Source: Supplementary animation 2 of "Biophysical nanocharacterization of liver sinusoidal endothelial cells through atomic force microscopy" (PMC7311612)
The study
A review, with some new data, of how atomic force microscopy (AFM) is used to image living liver sinusoidal endothelial cells (LSECs) over time and to measure their mechanics. LSECs carry fenestrae, open pores through the cell, typically 50-300 nm wide and grouped in sieve plates.

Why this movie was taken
It shows LSECs in culture 48 h after isolation, to compare with cells filmed earlier in culture. No drug treatment is mentioned. The image is made by a scanning tip, not by fluorescence, so there is no marker. The colours are a false-colour AFM scale with no key; they probably show surface height (darker is lower), but the caption does not say so. There is one panel; a thin rectangle drawn in some frames is not explained. The printed clock runs from 0 to 58 min. Scale bar 2 µm. The species is not stated for this movie (mouse LSECs are used elsewhere in the paper).

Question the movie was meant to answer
What do fenestrae do over about an hour in LSECs that have been in culture for 48 h?

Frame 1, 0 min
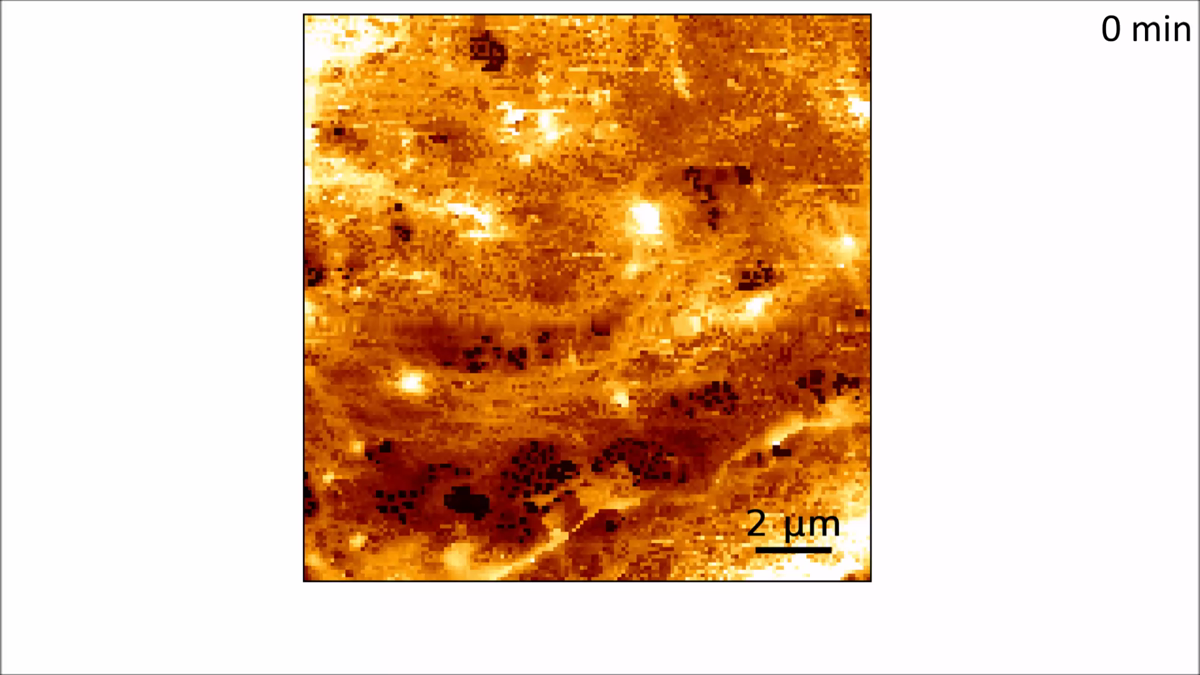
These liver sinusoidal endothelial cells are still fenestrated 48 h after isolation. In the liver they form the thin wall between blood and hepatocytes, and their fenestrae, pores with no diaphragm across them, let plasma and small lipoproteins through while holding back blood cells and large particles. Other work shows that fenestrae cluster in sieve plates where the cell is thinnest, framed by actin and spectrin, and that actomyosin and membrane organisation influence their number and width. Cultured LSECs tend to lose them over days, so the movie asks whether those remaining at 48 h still open, close or move within an hour.

Here the pores sit in separate sieve plates, the largest in a low, presumably thin strip of cytoplasm beside a raised ridge, with smaller groups scattered over the higher, mostly unperforated surface. Most pores span only one or two scan pixels, roughly 100-250 nm, so small changes in diameter will be hard to read. Among them lies an opening about 1 µm across, too wide for a normal fenestra; it is probably a gap formed by merged pores, though unresolved neighbours could look similar. The ridge may be a cell border or a thick actin bundle, and the raised spots could be vesicles or organelles under the membrane. One frame cannot show whether any pore is changing.

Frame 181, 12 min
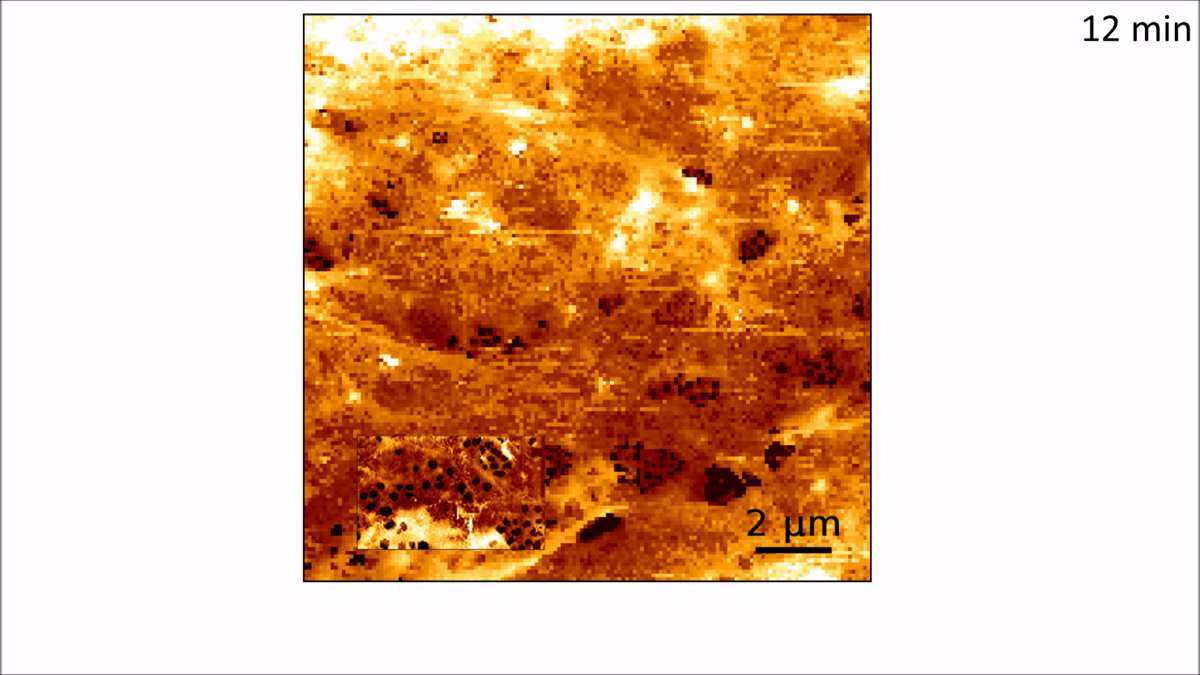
The cells rebuild their thin, perforated cytoplasm within minutes: sieve plates largely persist, but the openings in and around them turn over. By the 6 min scan, the roughly 1 µm gap in the large plate is gone, leaving low cytoplasm with small separate pores, so it was either bridged by new cytoplasm or was a tight cluster that spread apart. Two new gaps of similar size open along the raised ridge, too far away to be the old one displaced. Tension beside the ridge may have torn or merged pores there, though tip forces could contribute. On the higher surface, one small plate disappears and another shrinks, while raised spots shift, suggesting the cortex or organelles beneath are moving.

At 12 min only the inset is new; around it the 6 min scan is kept. Finer sampling shows round, distinct pores about 200-250 nm wide, confirming an intact sieve plate, but differences there cannot be counted as openings or closures.

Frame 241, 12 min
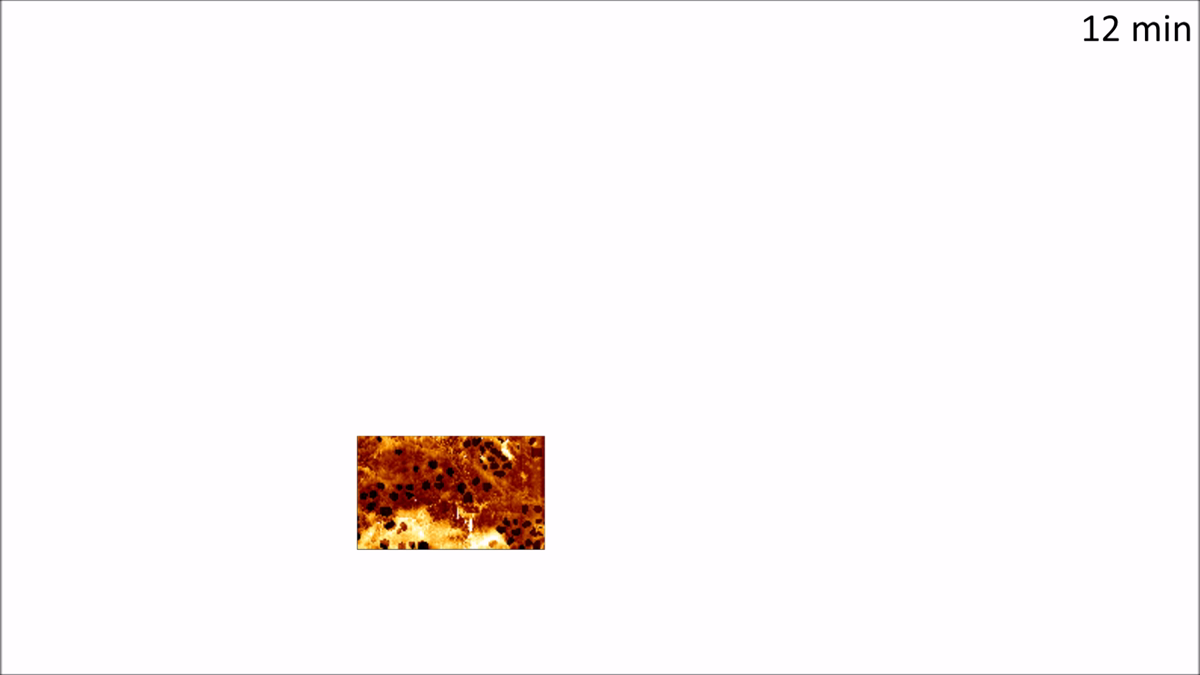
The sieve plate has not visibly changed: the clock still reads 12 min and the pores keep the same arrangement. The surrounding cell surface is simply no longer displayed, so nothing can be said here about the wide gaps along the ridge.

The detailed scan does show how this thin cytoplasm is organised. Fenestrae gather in several groups, separated by narrow unperforated strips and by a raised area with few pores. Faint diagonal strands run between two of the groups. These could be cytoskeletal bundles bordering the plates, as actin does in other LSEC work, but height alone cannot identify them. This scan is a baseline for following individual pores, provided later scans sample the same region as finely.

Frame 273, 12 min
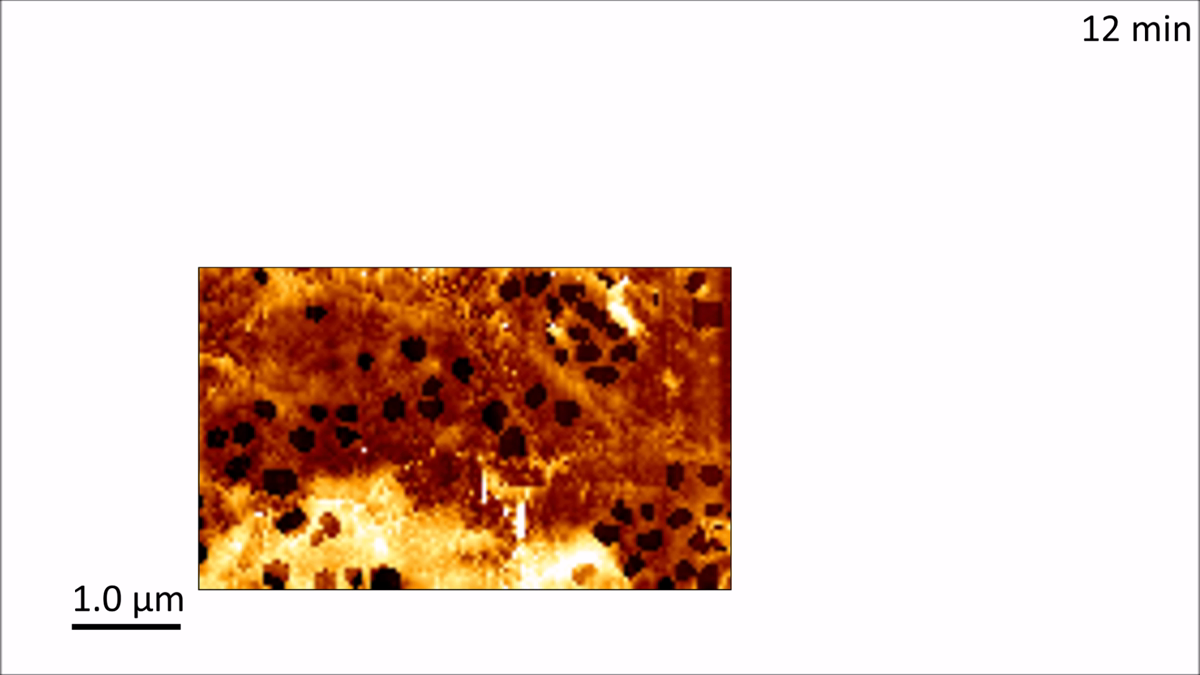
The sieve plate is unchanged, because this is the same 12 min scan enlarged, but pore architecture is now readable. Most fenestrae are about 150-300 nm wide, a broader range than the 200-250 nm given earlier. Packing differs locally: one compact group of roughly a dozen pores is divided by cytoplasmic bridges that are often narrower than the pores, while the fenestrae in the neighbouring low cytoplasm stand farther apart. A raised diagonal strand flanks the compact group, strengthening the idea of a cytoskeletal border, though its composition remains unknown.

The thicker cytoplasm is not bare. It carries a few pits, some with distinctly higher floors than the fenestrae in the thin sheet. These may be closed depressions, or pores too deep or narrow for the tip to reach the bottom. Tight packing suggests that the thin bridges could be where pores merge or separate, but no such event is visible yet.

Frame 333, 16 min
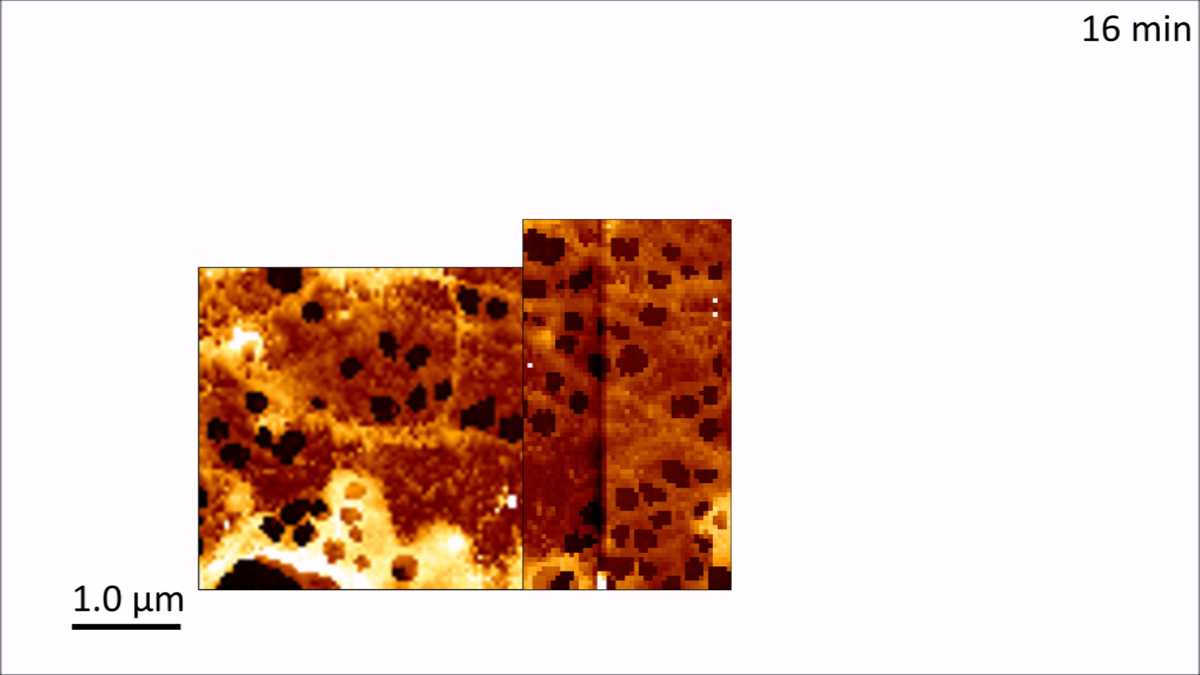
The sieve plates reorganise faster than they disappear. Within two minutes, by the 14 min scan that still fills the left of this view, pores in the thin cytoplasm have shifted by a few hundred nanometres relative to one another, so uniform stage drift alone cannot explain it. Near the thick cytoplasm, several pores have closed or moved away, leaving one tiny pore. Raised strands now run across and along the plate, possibly bundled actin that rearranges the pores and partitions the thin sheet, though tension or membrane folding could also raise such lines.

The thick cytoplasm has narrowed, carries more shallow pits, and borders a gap about 1 µm wide. This gap could be a tear, merged pores or an opening carried into view; a pulling cell edge is plausible, as is tip force.

On the right, newly scanned at 16 min, the cell remains well fenestrated, but coarser sampling and a different scan area prevent counting openings or closures there.

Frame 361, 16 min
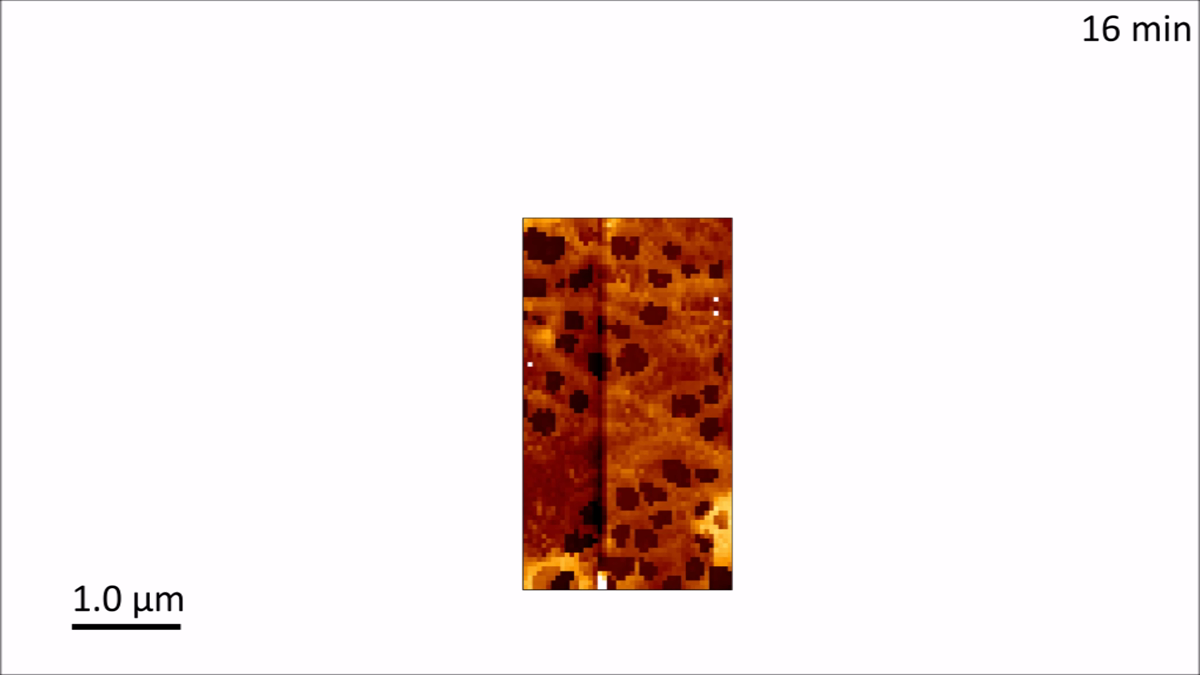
The endothelial cell has not visibly changed: this is the same 16 min scan, with the older neighbouring scan no longer displayed. No fenestra can be said to have closed or opened, and the large gap beside the thick cytoplasm is simply out of view.

The remaining region shows that porosity is uneven even within the low, thin cytoplasm. Roughly 40 openings, mostly about 150-270 nm wide, form loose groups, while a patch nearly 1 µm across has almost none although it lies as low as the perforated sheet. Thinness therefore seems insufficient to make a fenestra; local membrane or cytoskeletal organisation probably matters too, although the height step along the straight dark band, probably a scan artefact, makes comparison across it unreliable. A few wider, irregular openings, up to about 400 nm, could be merged pores or close neighbours whose dividing bridge is too narrow to resolve at this sampling.

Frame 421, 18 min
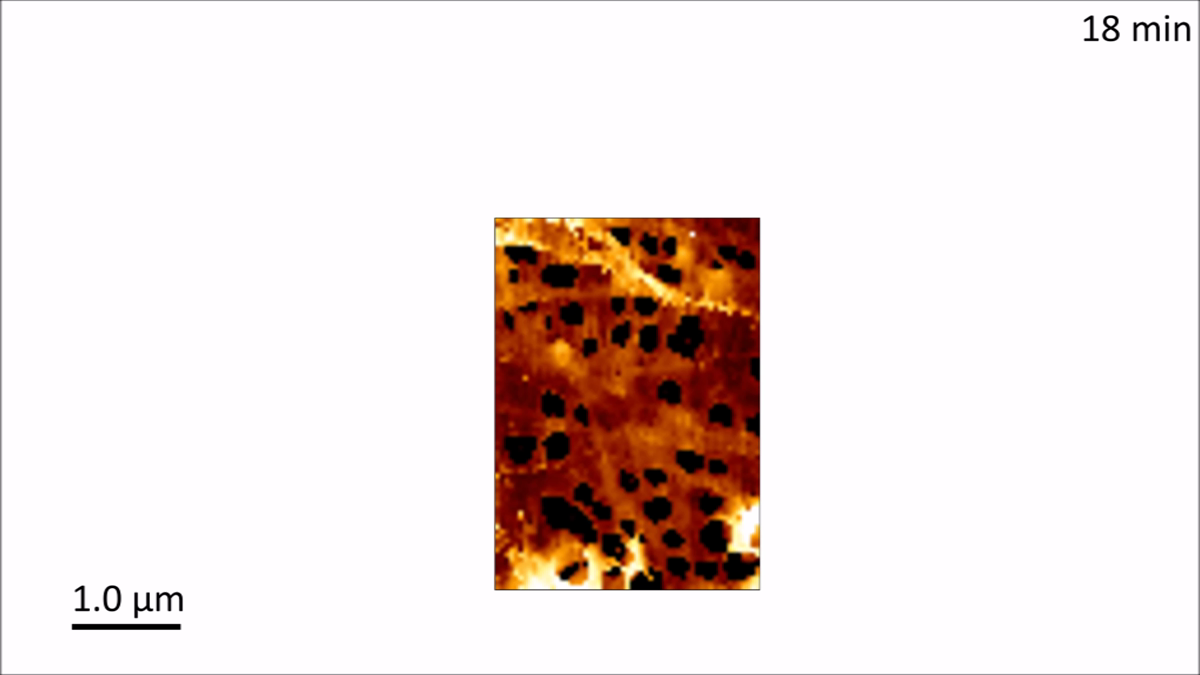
The endothelial cell keeps its overall sieve-plate layout while remodelling single fenestrae within a minute or so. Much of the cluster near the far edge of the plate remains recognisable, but an opening almost 400 nm wide beside the pore-poor patch has given way by 18 min to a pore about 220 nm across, if the match is right. Meanwhile, where small pores bordered that patch, an irregular opening about 0.6 µm long has appeared. It probably formed by rupture of narrow bridges between pores, though unresolved bridges or tip force could also explain it.

A raised diagonal strand now stands out between two pore groups, continuous where relief was ragged a minute earlier. It could be an actin bundle tightening or a membrane fold. The pores below it have not all moved equally, which favours local deformation over uniform drift. One raised mound has also receded at the plate margin. The altered height contrast since 16 min makes pore depths and strand heights unsafe to compare with that scan.

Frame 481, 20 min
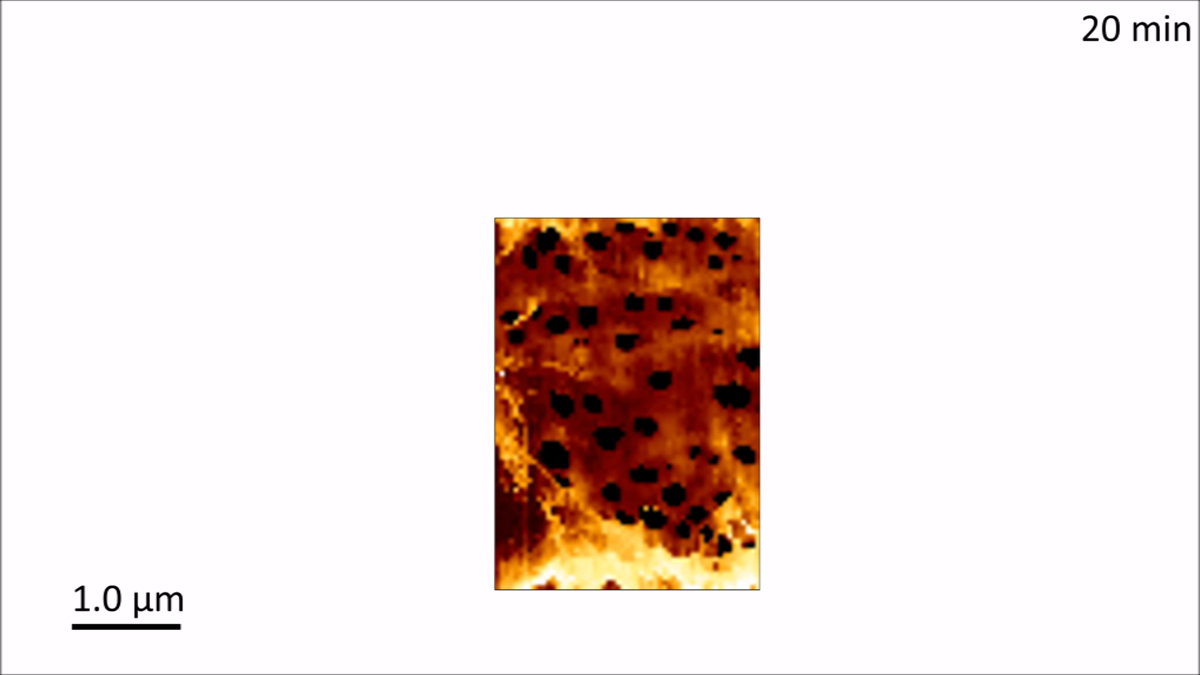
The endothelial cell repairs or divides its wide openings while thick cytoplasm spreads along the plate margin, and fenestra number stays roughly the same. A pore about 0.3 µm wide below the old diagonal strand, already holding a raised speck at 18 min, appears as two pores by 19 min. At 20 min one is narrow and the other tiny. A cytoplasmic bridge probably grew across it, and both then shrank. The 0.6 µm opening is also gone, replaced by smaller pores, so if it was a rupture, the cell sealed or covered it within two minutes.

Patchy raised cytoplasm there has become a continuous, largely unperforated band, perhaps by inward flow or cortical contraction. A raised rim now borders a low, pore-free area, again showing that low cytoplasm need not be fenestrated. The diagonal strand has flattened, favouring a labile bundle or membrane fold over a fixed plate border. A lone pore and a nearby pair persist near their old positions, so turnover is local.

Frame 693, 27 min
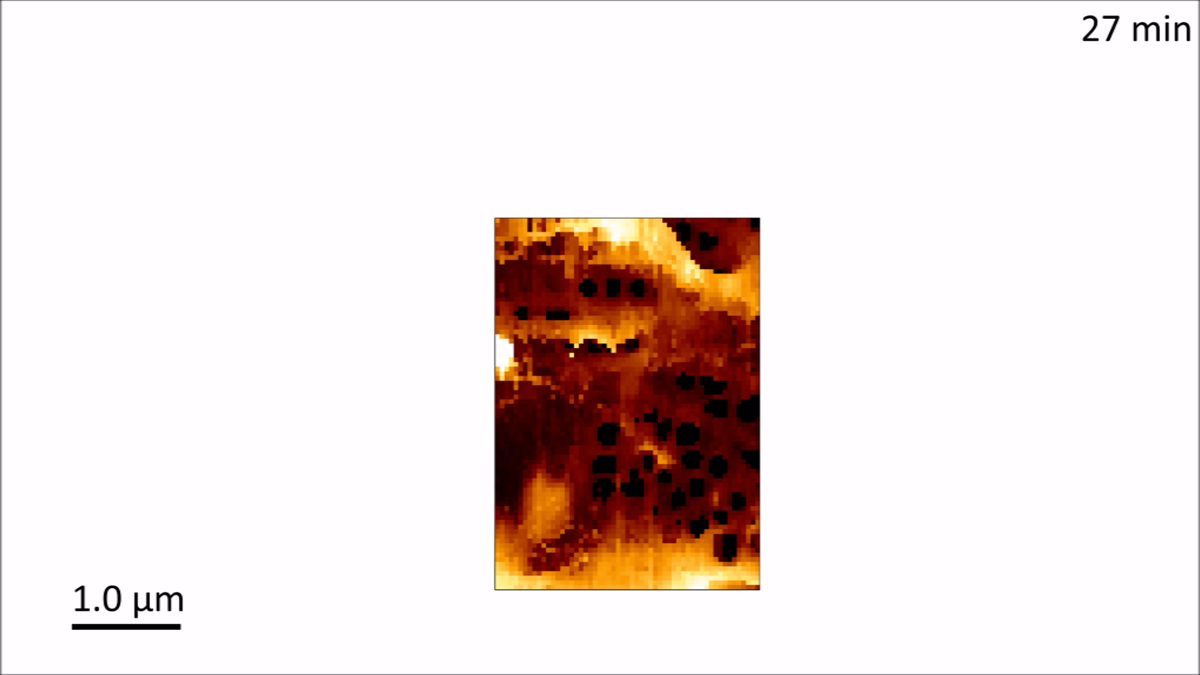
The endothelial cell gathers scattered fenestrae into a compact sieve plate over about five minutes, then loses much of the neighbouring porosity within one. From 20 to 25 min, pores near the thick margin draw together while a straight strand beside them gives way to a curved raised rim around the group. This resembles the actin-framed plates known from other LSEC work. There, inhibiting ROCK or myosin II lets actin fibres round up, and the curved fibres border new plates (PMC9456121), so slackening of a tensed bundle explains the bend at least as well as contraction. New pores may also contribute, since the group looks more numerous as well as denser.

At 26 min the pores nearest the rim form a ring almost 1 µm across around a raised centre. By 27 min neither rim nor ring is distinct, but roughly twenty pores remain clustered, so a strand can border a plate yet be short-lived. Farther from that margin, about fifteen pores still present at 26 min have dwindled to two short rows and a ragged line of openings under a new ridge, while thick cytoplasm has appeared beyond. Closure by spreading cytoplasm is plausible, but this change is abrupt, and sideways cell movement or a shifted scan area could also explain it.

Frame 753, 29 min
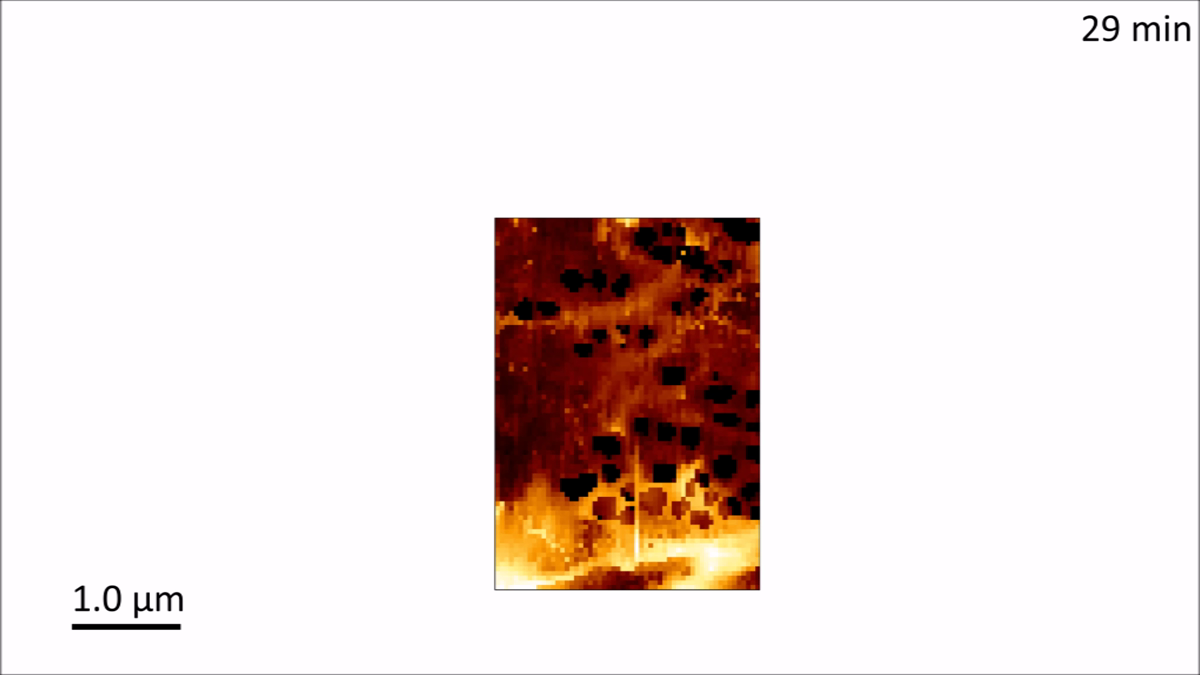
The endothelial cell thickens its sieve plate from the margin inward, and raised cytoplasm carries the pores there upward without filling them in visibly. At 28 min the raised cytoplasm had only reached the lowest pores. By 29 min it surrounds about half a dozen pits whose floors stand higher, at least one where a deep pore stood a minute earlier. Measured from their own rims, the pits are about as deep as the neighbouring pores register, although those run off the bottom of the height scale and may be deeper. The pores may therefore persist as openings in thicker cytoplasm whose bottoms the tip no longer reaches, or membrane may close them below; other AFM work on live LSECs shows some fenestra rings filled with membrane (PMC5554186). The remaining deep pores spread apart, so the compact plate was short-lived.

Beyond the margin, two rows of three and two pores hold almost still, arguing against wholesale drift. The ridge beside them flattens into a branching strand, and the ragged openings become four separate pores. The thick cytoplasm farther out recedes, exposing or forming a cluster of about ten pores, so the loss I described at 27 min was at least partly temporary.

